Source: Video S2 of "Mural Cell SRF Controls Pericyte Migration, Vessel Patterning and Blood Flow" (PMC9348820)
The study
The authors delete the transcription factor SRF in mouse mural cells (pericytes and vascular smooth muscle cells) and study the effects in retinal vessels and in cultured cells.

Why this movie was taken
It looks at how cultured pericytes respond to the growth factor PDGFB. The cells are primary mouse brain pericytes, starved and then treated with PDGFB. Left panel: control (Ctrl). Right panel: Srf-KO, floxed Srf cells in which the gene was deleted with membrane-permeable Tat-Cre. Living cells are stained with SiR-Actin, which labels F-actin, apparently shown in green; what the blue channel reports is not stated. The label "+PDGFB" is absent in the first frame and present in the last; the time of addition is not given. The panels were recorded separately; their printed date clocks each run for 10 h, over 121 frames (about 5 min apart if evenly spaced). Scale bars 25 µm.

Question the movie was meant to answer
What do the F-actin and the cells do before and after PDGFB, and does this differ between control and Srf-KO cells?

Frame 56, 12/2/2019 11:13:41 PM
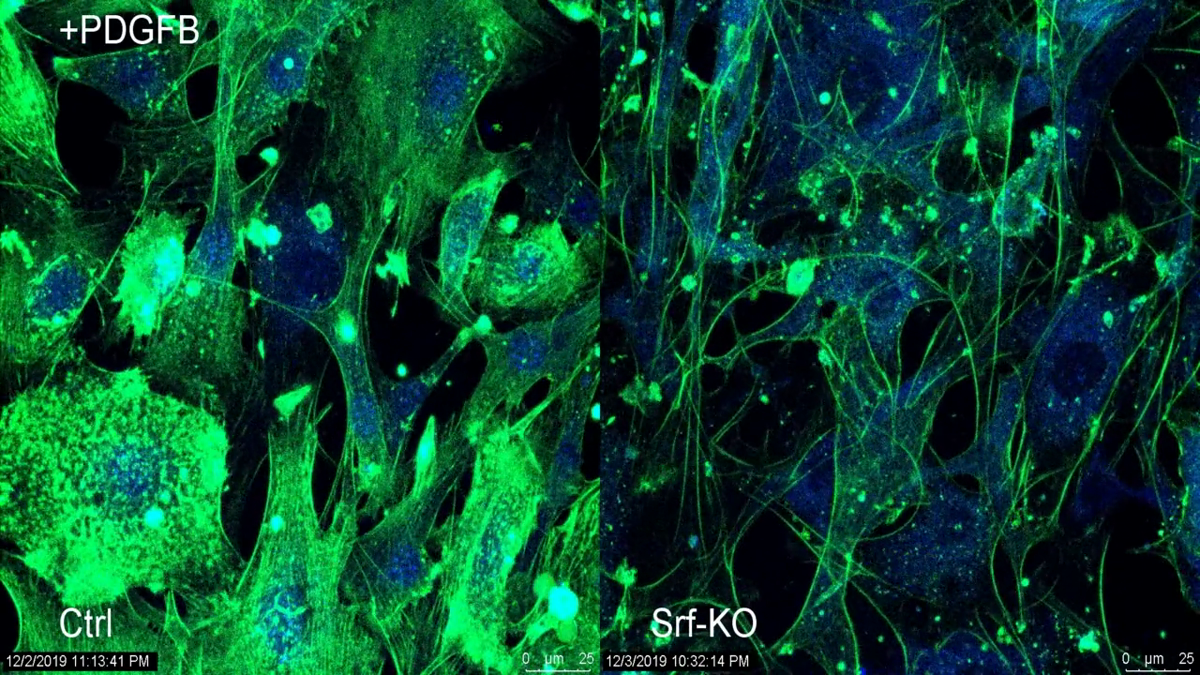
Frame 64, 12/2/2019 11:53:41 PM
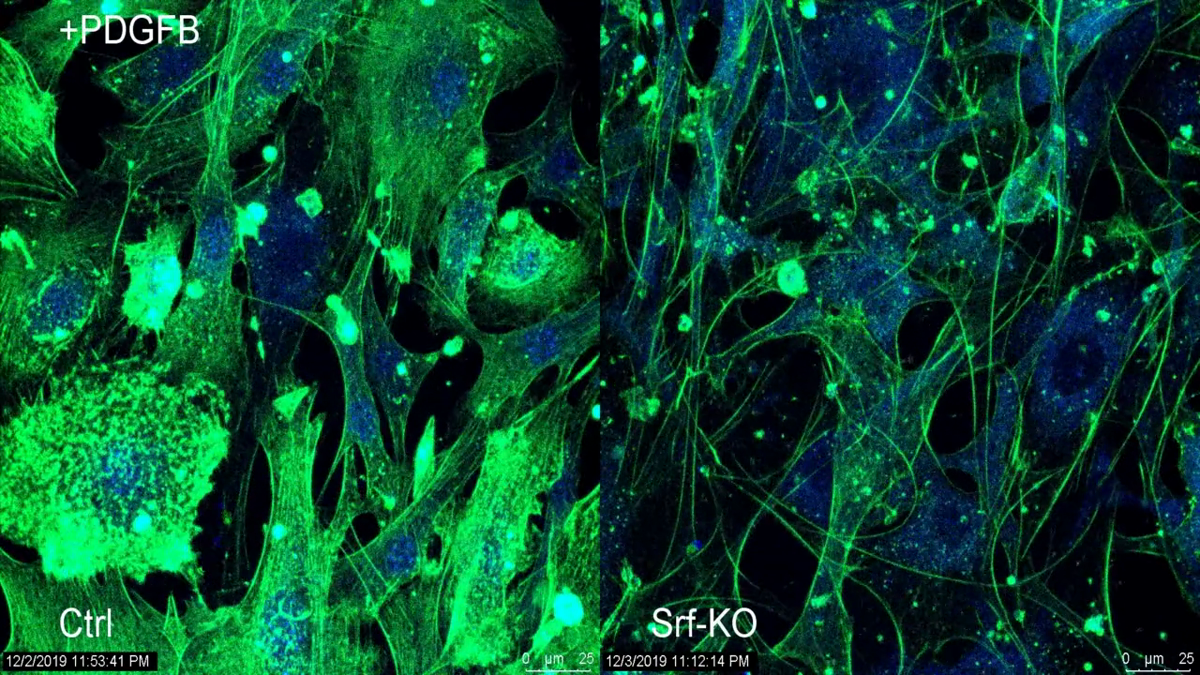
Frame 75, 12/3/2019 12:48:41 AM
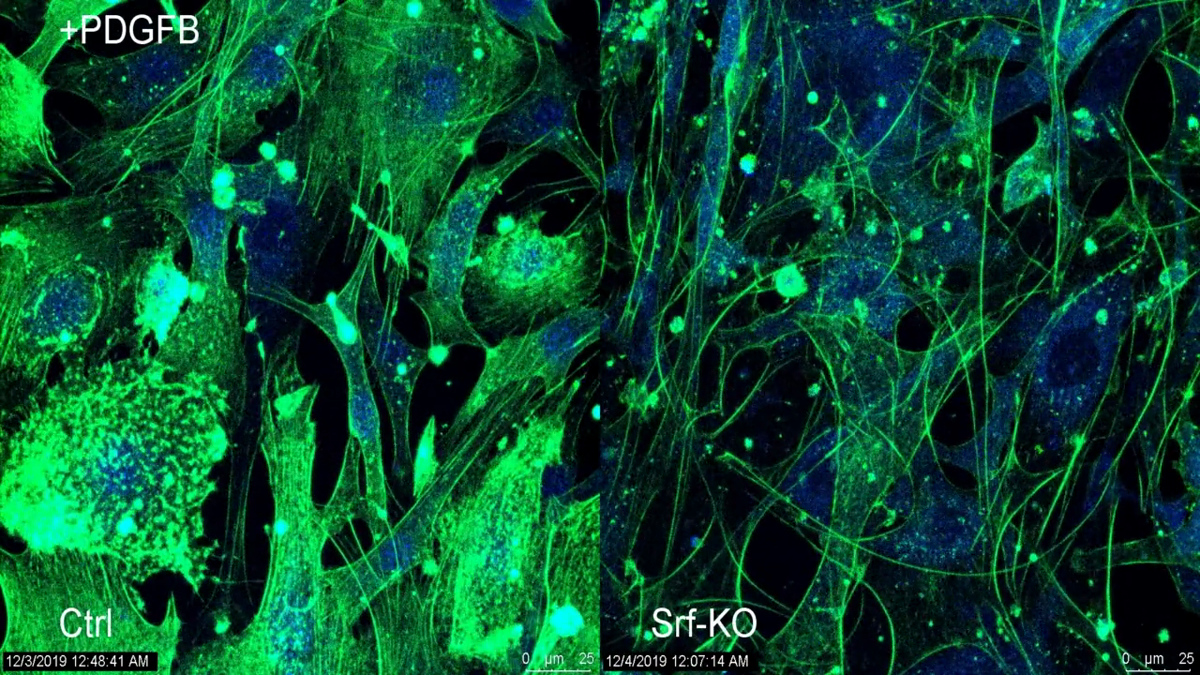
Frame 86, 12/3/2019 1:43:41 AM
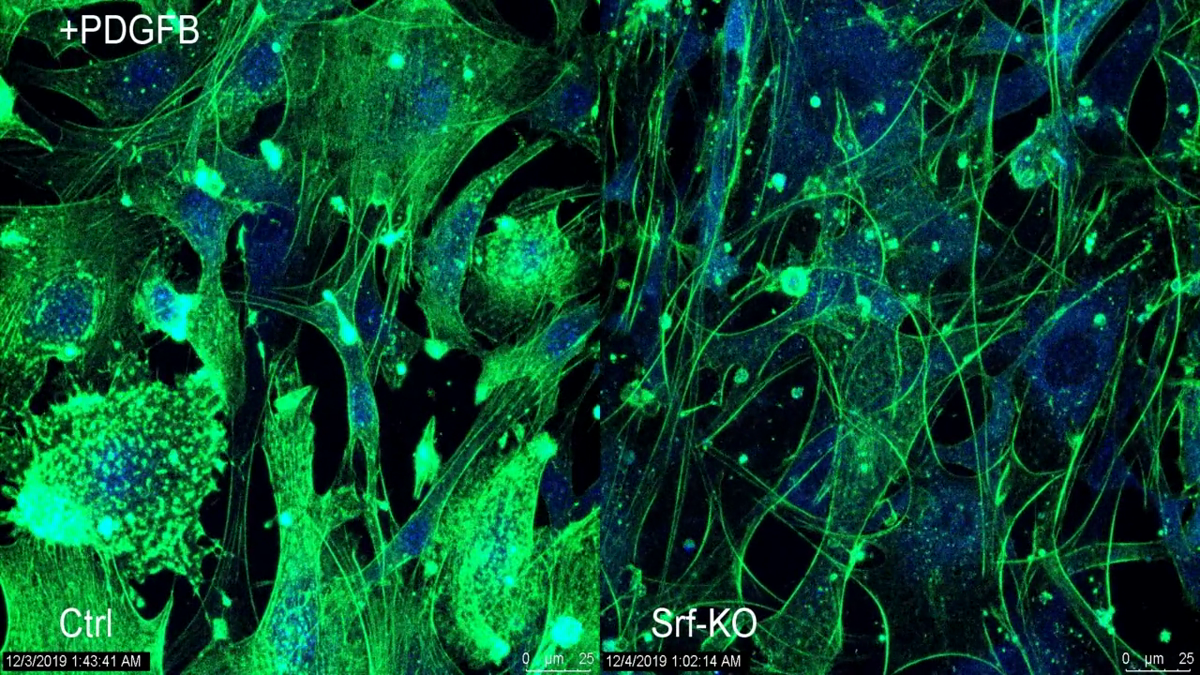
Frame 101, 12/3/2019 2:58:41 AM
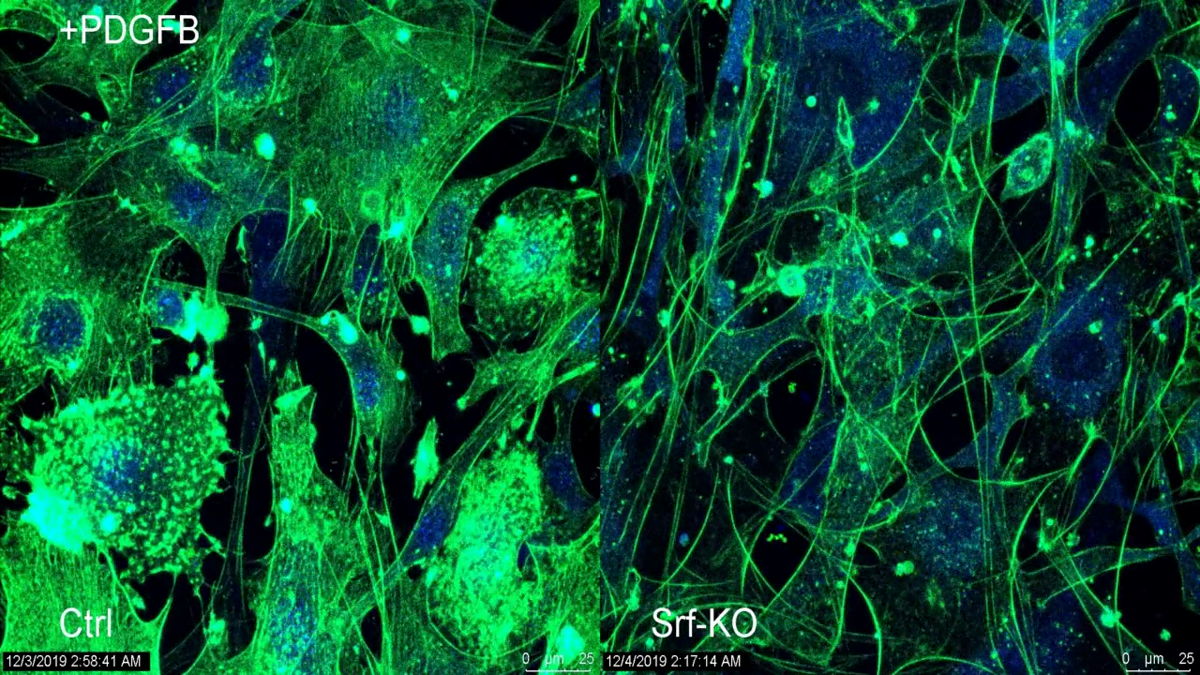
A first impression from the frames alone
Srf-KO cells accumulate long curved actin bundles, in two geometries. Seen: after a less distinct phase around frames 33-49, the knockout bundles become more numerous and sharper. Bundles on the left run nearly parallel. Those in the centre and lower centre form arcs and loops, some crossing actin-poor cell bodies or bordering openings. Established: SRF supports expression of actin and contractile genes, so a growing visible bundle network is not the simple expectation. Inference: with less myosin or turnover, a limited actin pool could be kept in a few long-lived, slack bundles, while an aligned region still carries tension. Thinning cells, focus drift or continued dye uptake could also reveal bundles already present.

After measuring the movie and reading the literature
Knockout pericytes slowly gain long actin cables
In the one filmed field of pericytes lacking SRF, described as hardly reacting to PDGFB, visible long actin cables increased by about half over roughly three hours, but strongly curved ones did not clearly increase and the actin-stabilising dye cannot be ruled out as a cause.

What cannot be decided comes first. There is one knockout field, no vehicle arm, no fixed stain, no z-stack and no other probe, so the cause of the change is untested. Several measurements also go against the first reader. Strongly curved segments do not clearly increase: 14 and 20 before the PDGFB label, 16 to 21 late. Left and centre bundles have similar local curvature and differ in alignment. Diffuse actin signal rose at least as much as thin-structure signal, so a shift of actin into bundles is not shown.

What is seen is a clear late rise in visible bundle length. Measured after local contrast normalisation, it averages 2,182 px before the label, 1,872 px in frames 31-47 and 3,377 px from frame 61, with no overlap between late and earlier frames. It is higher late in 15 of 16 tiles of the field; the early dip is weaker, in 11 of 16. Thresholds and brightness do not explain it. Sharpness and bundle width stay steady, against gross defocus but not against a small plane shift. Close up, strands appear, lengthen and move. In the control field the same measure falls and stays low, though saturation may hide bundles there.

The most likely reading is ordinary re-formation of ventral and edge bundles in thin, overlapping, moving cells. The concave edge arc, in which line tension balances surface tension (PMC8391736), fits only part: 26 of 78 late curved segments border a gap, 22 of those with the gap inside the curve. The others are unexplained, and tension was not measured. Slack storage lacks support, since curvature does not distinguish the regions and persistence rises only slightly, from 0.41 before the label to 0.48-0.49 late.

The strongest rival is the dye. SiR-actin is reported to increase stress-fibre number and thickness (PMC12684325), and the scratch assay used 750 nM with verapamil. A flat start and delayed rise differ from the simple loading curve in Video S1, but do not exclude slow stabilisation.

The source paper prints this field in Figure S2K. At 6 h the knockout strands are visibly denser, while its legend reports no detectable F-actin accumulation at the arrowheads; Figure 2E already shows long curved knockout strands. What remains new is modest: in this one field, 'almost no reaction' overlooks a late rise in bundles. Fixed phalloidin with a vehicle arm would settle whether it is biology or dye.

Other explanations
1. SiR-actin itself promotes, thickens or favours fibres over hours (about 35%). For: it increases stress-fibre number and thickness and prefers fibres and edges (PMC12684325); 750 nM plus verapamil in S1. Against: KO signal is flat or falling for about 4 h, then rises, unlike the immediate, slowing rise in S1; control ridge length falls. S2 dose not found.
2. Plane shift or thinning reveals existing bundles (about 15%). For: no z-stack. Against: width and sharpness steady, strands seen to form and move.
3. Actin pool stored in slack long-lived curved bundles beside a tense aligned region, the first reader's idea (about 5%). For: Actb is reduced; the left is more aligned. Most curved segments do not border gaps, so slack there is not directly excluded. Against: curved segments do not clearly increase, curvature is alike left and centre, 12-frame persistence is only 0.48-0.49 late vs 0.41 before the label and 0.32 in the dip, chance 0.12-0.17.
4. Brightness or gain alone: rejected as sole cause.

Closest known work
PMC12684325 (opened, passages): nearest for the rise; SiR-actin increases stress-fibre number and thickness. Same probe, different cells.
PMC8391736 (opened, passages): circular concave actin arcs, also without myosin IIA. Same shape as the gap-bordering minority; no SRF or PDGFB.
PMC12813672 (opened, passages): Mrtfab-null fibroblasts lack well-defined stress fibres, with less F-actin and contractility. Same pathway, static.
PMC9348820 (opened, passages and figures): same movie; strands shown, rise not described.
PMC4714978 (abstract only): arcs fuse into stress fibres.
Left as new: only the late rise in visible bundle length in this one KO field. Searches gave no direct SRF-null time course.

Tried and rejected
Raw-intensity ridges were replaced by contrast-normalised ones because signal rises. Circle fits called most short segments curved, so sagitta/length was used. My earlier statement that edge arcs explain many curves was narrowed after counting: 26 of 78. Scaling and blurring real frames tested the detector. S1 could not resolve single bundles. Control bundle loss is weak evidence because saturated pixels rise (0.015 to 0.033).

